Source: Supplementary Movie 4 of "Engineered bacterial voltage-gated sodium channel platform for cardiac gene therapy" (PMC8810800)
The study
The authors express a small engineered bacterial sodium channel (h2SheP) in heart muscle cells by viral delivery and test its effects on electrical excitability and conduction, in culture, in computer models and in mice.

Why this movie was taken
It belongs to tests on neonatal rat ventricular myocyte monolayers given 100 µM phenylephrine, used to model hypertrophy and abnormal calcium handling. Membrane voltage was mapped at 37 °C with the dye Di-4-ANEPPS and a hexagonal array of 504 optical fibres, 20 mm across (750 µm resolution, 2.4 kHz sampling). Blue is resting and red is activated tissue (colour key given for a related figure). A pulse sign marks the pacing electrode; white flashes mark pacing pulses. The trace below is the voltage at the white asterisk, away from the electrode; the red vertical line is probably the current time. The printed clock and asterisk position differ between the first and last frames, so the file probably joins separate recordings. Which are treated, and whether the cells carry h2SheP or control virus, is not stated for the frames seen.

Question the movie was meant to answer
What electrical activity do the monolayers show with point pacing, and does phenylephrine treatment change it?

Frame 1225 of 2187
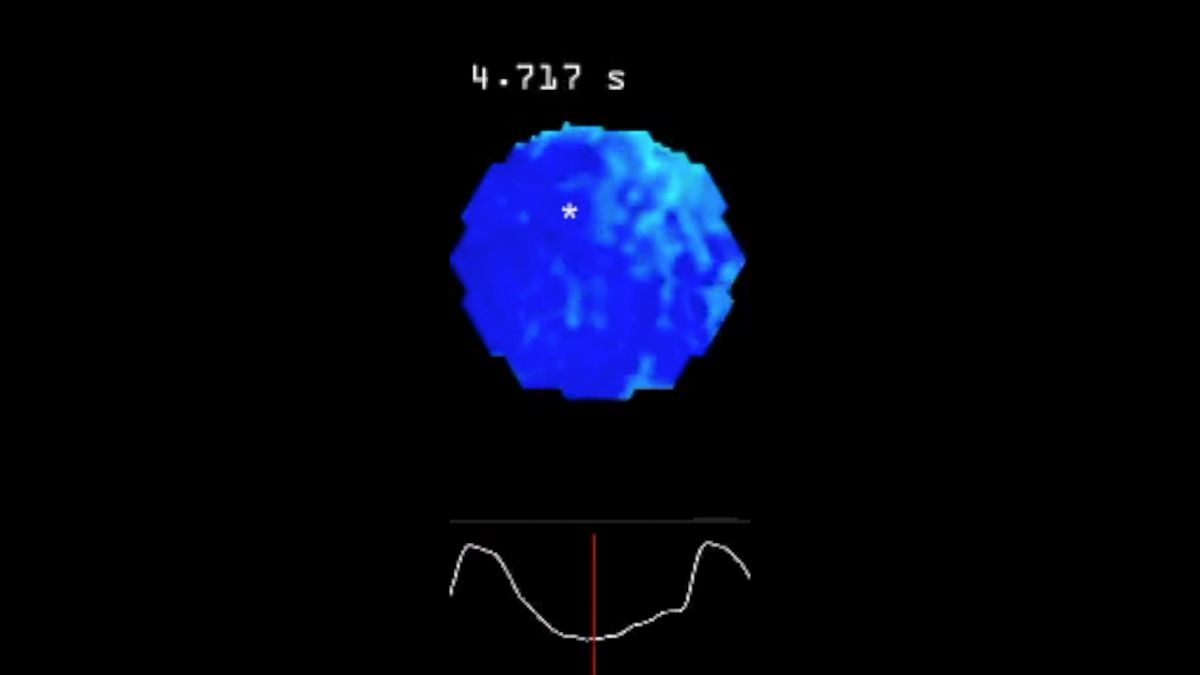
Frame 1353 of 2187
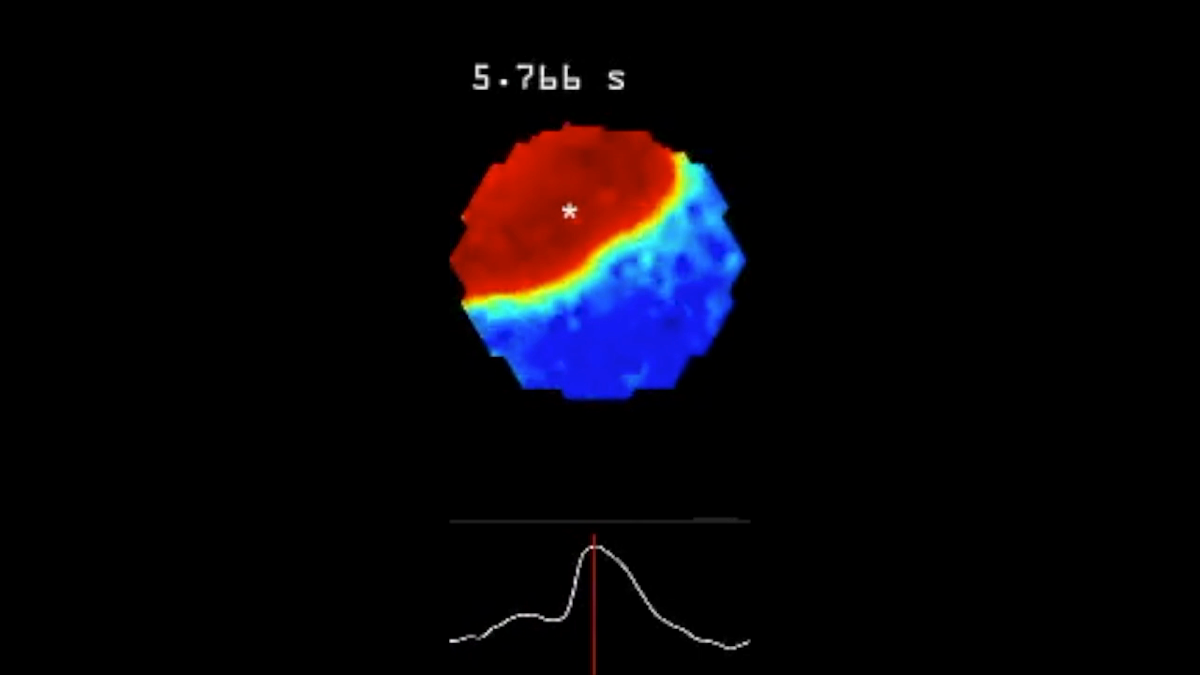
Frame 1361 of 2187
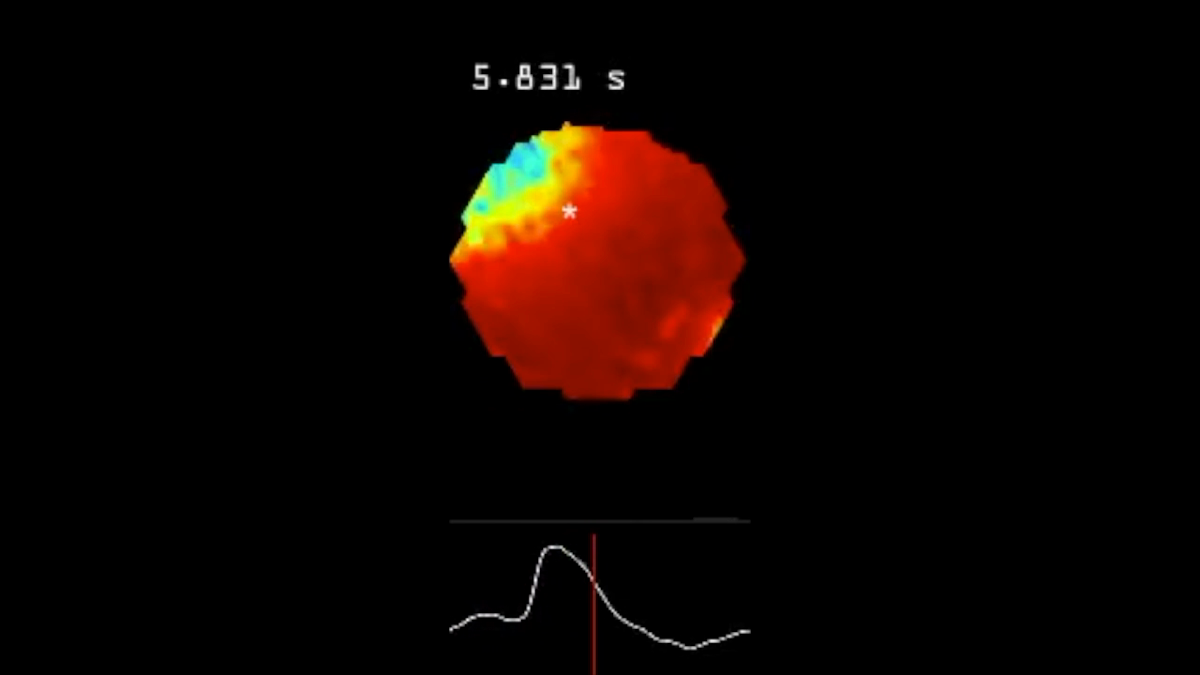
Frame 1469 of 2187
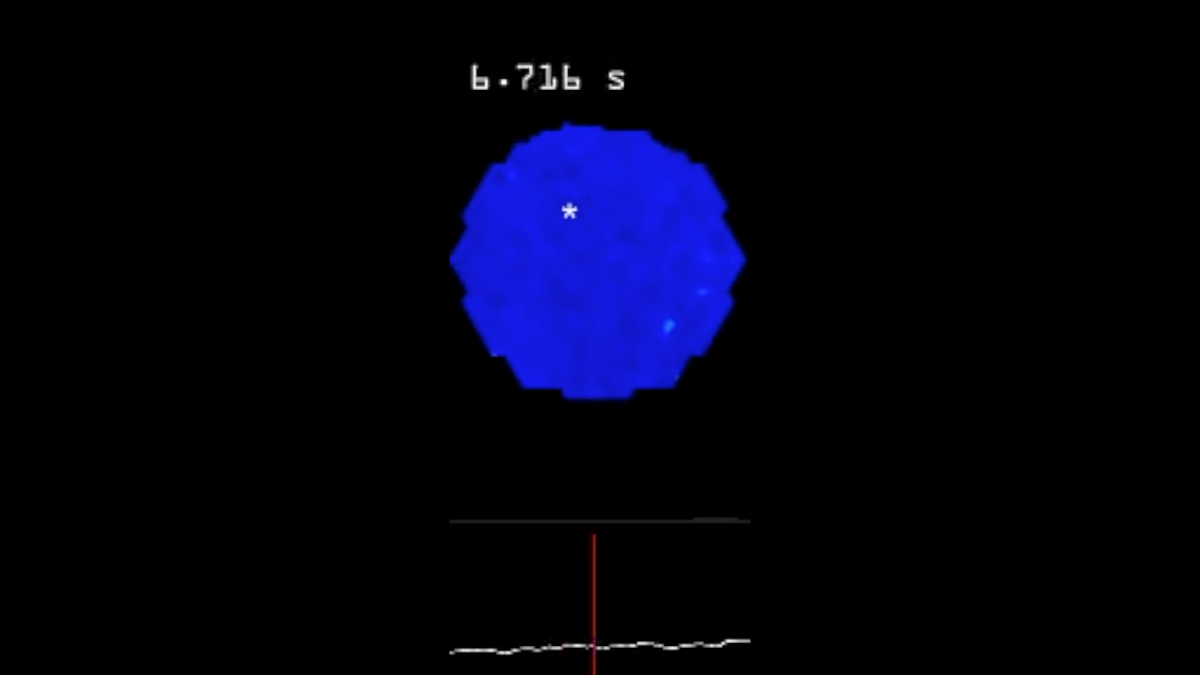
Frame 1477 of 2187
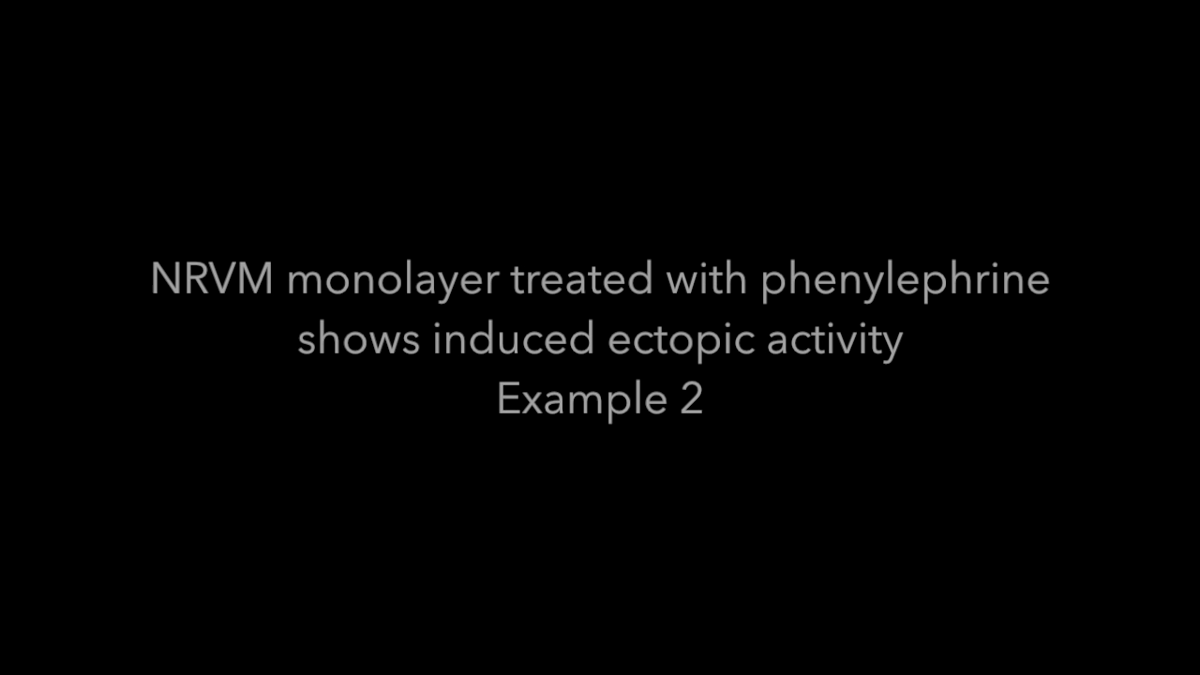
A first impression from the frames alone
Before both runs stop, beats spread out while humps keep a similar delay after each upstroke, then fail. Seen: the first sheet's last upstrokes are about 0.39, 0.40 and 0.45 s apart, with ramps or humps peaking roughly 0.36-0.40 s after the preceding upstroke. The hump near 5.65 s dips before an arriving wave fires the site, and the one near 6.13 s fails. In the second sheet the last gaps are about 0.3 and 0.4 s, and humps near 1.02 and 1.48 s come about 0.3 s after upstrokes and fail. Inference: the timing of release may change little while its size falls below threshold, so termination would be an amplitude failure synchronised over centimetres. The final beat in the second sheet rises from a flat baseline after the local hump has ended, suggesting that regions uncouple in timing first. Contraction could give a similarly delayed hump.

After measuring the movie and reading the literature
Late voltage bumps trail each heart-cell wave
In two recordings of drug-treated heart-cell sheets, runs of extra beats slow and then stop with a small late voltage bump that fails to fire, and the bump tends to come later where the last wave arrived later, so it is not simultaneous across the sheet; what causes the bump was not tested.

Tests that would settle the cause could not be run: contraction block, simultaneous calcium, exchanger block and full-rate fibre data are not in the files. What follows separates what is seen from what is inferred.

Seen. Sheets of neonatal rat heart cells given phenylephrine show runs of extra beats. In both late clips the gaps widen before the run stops (0.38, 0.41, 0.45 s; 0.29, 0.32, 0.43 s). A late hump follows each of these beats, peaking about 0.35-0.39 s and 0.25-0.31 s after the upstroke, and the last one fails. Its delay lengthens by 4-12% over the last three humps, less than the gap does. It is absent after 5 of 5 paced beats, one of them in the second example.

In 3 of 3 measurable humps, regions excited later by the last wave show a later hump (slopes 0.72, 0.81, 1.11; r 0.84, 0.71, 0.78). In the second sheet the wave changed direction once and the correlation changed with it. So the first reader's 'synchronised over centimetres' is too strong. The evidence also has limits. In the first sheet the hump crosses faster than the wave did (60 against 100 ms by quartiles), so the local delay is not fixed and some synchrony is present. The second sheet's penultimate hump is small, measurable at 451 of 595 points, not monotonic by quartile, and weaker in another window (r 0.54). Waves share directions, so a fixed tissue gradient is not wholly excluded.

The second sheet's last beat, rising from a flat baseline 139 ms after the local hump, does not require uncoupling: the firing region had been excited about 42 ms later and its wave took about 43 ms to return; about 54 ms is a longer local wait. In the first sheet, by contrast, the last beat arose from a region excited nearly first, so late excitation is not a general rule.

Inferred. The authors' explanation, delayed afterdepolarisations, fits best. A motion component is unlikely as sole cause but no motion blocker is stated. Whether runs end because the hump becomes too small is unresolved: only the last hump shrinks, earlier ones grow, and map levels before two successful first-sheet beats were no higher than the final failed hump nearby.

Supplementary Fig. 10 plots incidence, not humps or stopping. Latency near 0.3 s in rat muscle and slowing before termination are in print. Only the map-level trailing remains, in two clips, and two pertinent calcium papers could not be opened. This is mainly an ordinary case of triggered activity winding down.

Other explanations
1. Contraction artefact (about 8%): no motion blocker is stated for mapping (blebbistatin only for cell isolation). Against: absent after 5 of 5 paced beats, which should contract too. Uniform upward sign is weak evidence because the map clips low values. A calcium-driven after-contraction would mimic or add to the hump and is not excluded.
2. Pacemaker-like automaticity at a fixed focus (about 4%): against, origins move and humps rise then fall without firing. Abnormal automaticity at shifting sites is harder to exclude.
3. Re-entry or electrotonic image of activity outside view (about 3%): no circuit seen, but several origins are at or near the array edge.
4. Display effects: clips are scaled separately, so sizes cannot be compared between clips; ex2's map flattens values below about 0.2 of trace height, making its hump timing less certain.
5. For the spatial pattern: residual repolarisation tail of the last wave, or in ex2's penultimate hump the foot of the next wave, could shift peak times. Waves 0 and 2 in ex2 run similarly, so the final hump also correlates with wave 0 (r 0.61); ex1's final hump correlates with waves 0 and 1 too (r 0.58, 0.52). A fixed tissue gradient is therefore not fully excluded in ex1.

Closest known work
Nearest opened: PMC6062622 (rat trabeculae, isoproterenol and caffeine): first after-contraction at 310 +/- 4 ms, temporally aligned. Same: narrow latency near 0.3 s after a beat in multicellular rat muscle. Differs: force/calcium, stimulated beats, no centimetre voltage map, no end of runs.
PMC13678072 (opened passages): hypothesis paper stating DAD activity 'usually spontaneously terminates with slowing the firing rate' and the fastest of several sources leads. This covers slowing and shifting sources. It cites Johnson et al. 1986, not opened.
PMC12221671 (opened passages): optical subthreshold afterdepolarisations in mouse CPVT hearts, with blebbistatin; concerns conduction slowing.
PMC4332283 (opened passages): triggered beats after pacing; background.
PMC8810800 (source, opened): names the mechanism, shows the movie.
PMC2967435 and PMC3094080 (spontaneous calcium release in whole heart): could not be opened and may already contain the spatial result.
Left as new: only the map-level link between subthreshold hump time and the preceding wave's arrival, in two monolayers.

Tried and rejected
Activation-relative windows bias the slope towards 1; replaced by fixed windows.
An earlier comparison of 116 ms hump spread with 112 ms wave spread (5-95%) is withdrawn as evidence of an equal-speed echo: noise widens it, and quartile medians give 60 against 100 ms.
'Late-excited edge region keeps the run going' as a general rule: fails in ex1.
Hump delay against preceding interval across points: weak and negative (Spearman -0.26), confounded with activation order; hump size against interval -0.45 (larger gap, smaller hump), which is opposite to recovery with rest and not explained.
Amplitude fall at the same points (0.195 to 0.092, n 191): windows not comparable.
Same-dish test by outline and pattern: inconclusive. The '20s after' asterisk position matches Example 2's first clip, not Example 1's, so dish identity rests on captions.
Stimulus marks picked up as peaks were ignored.

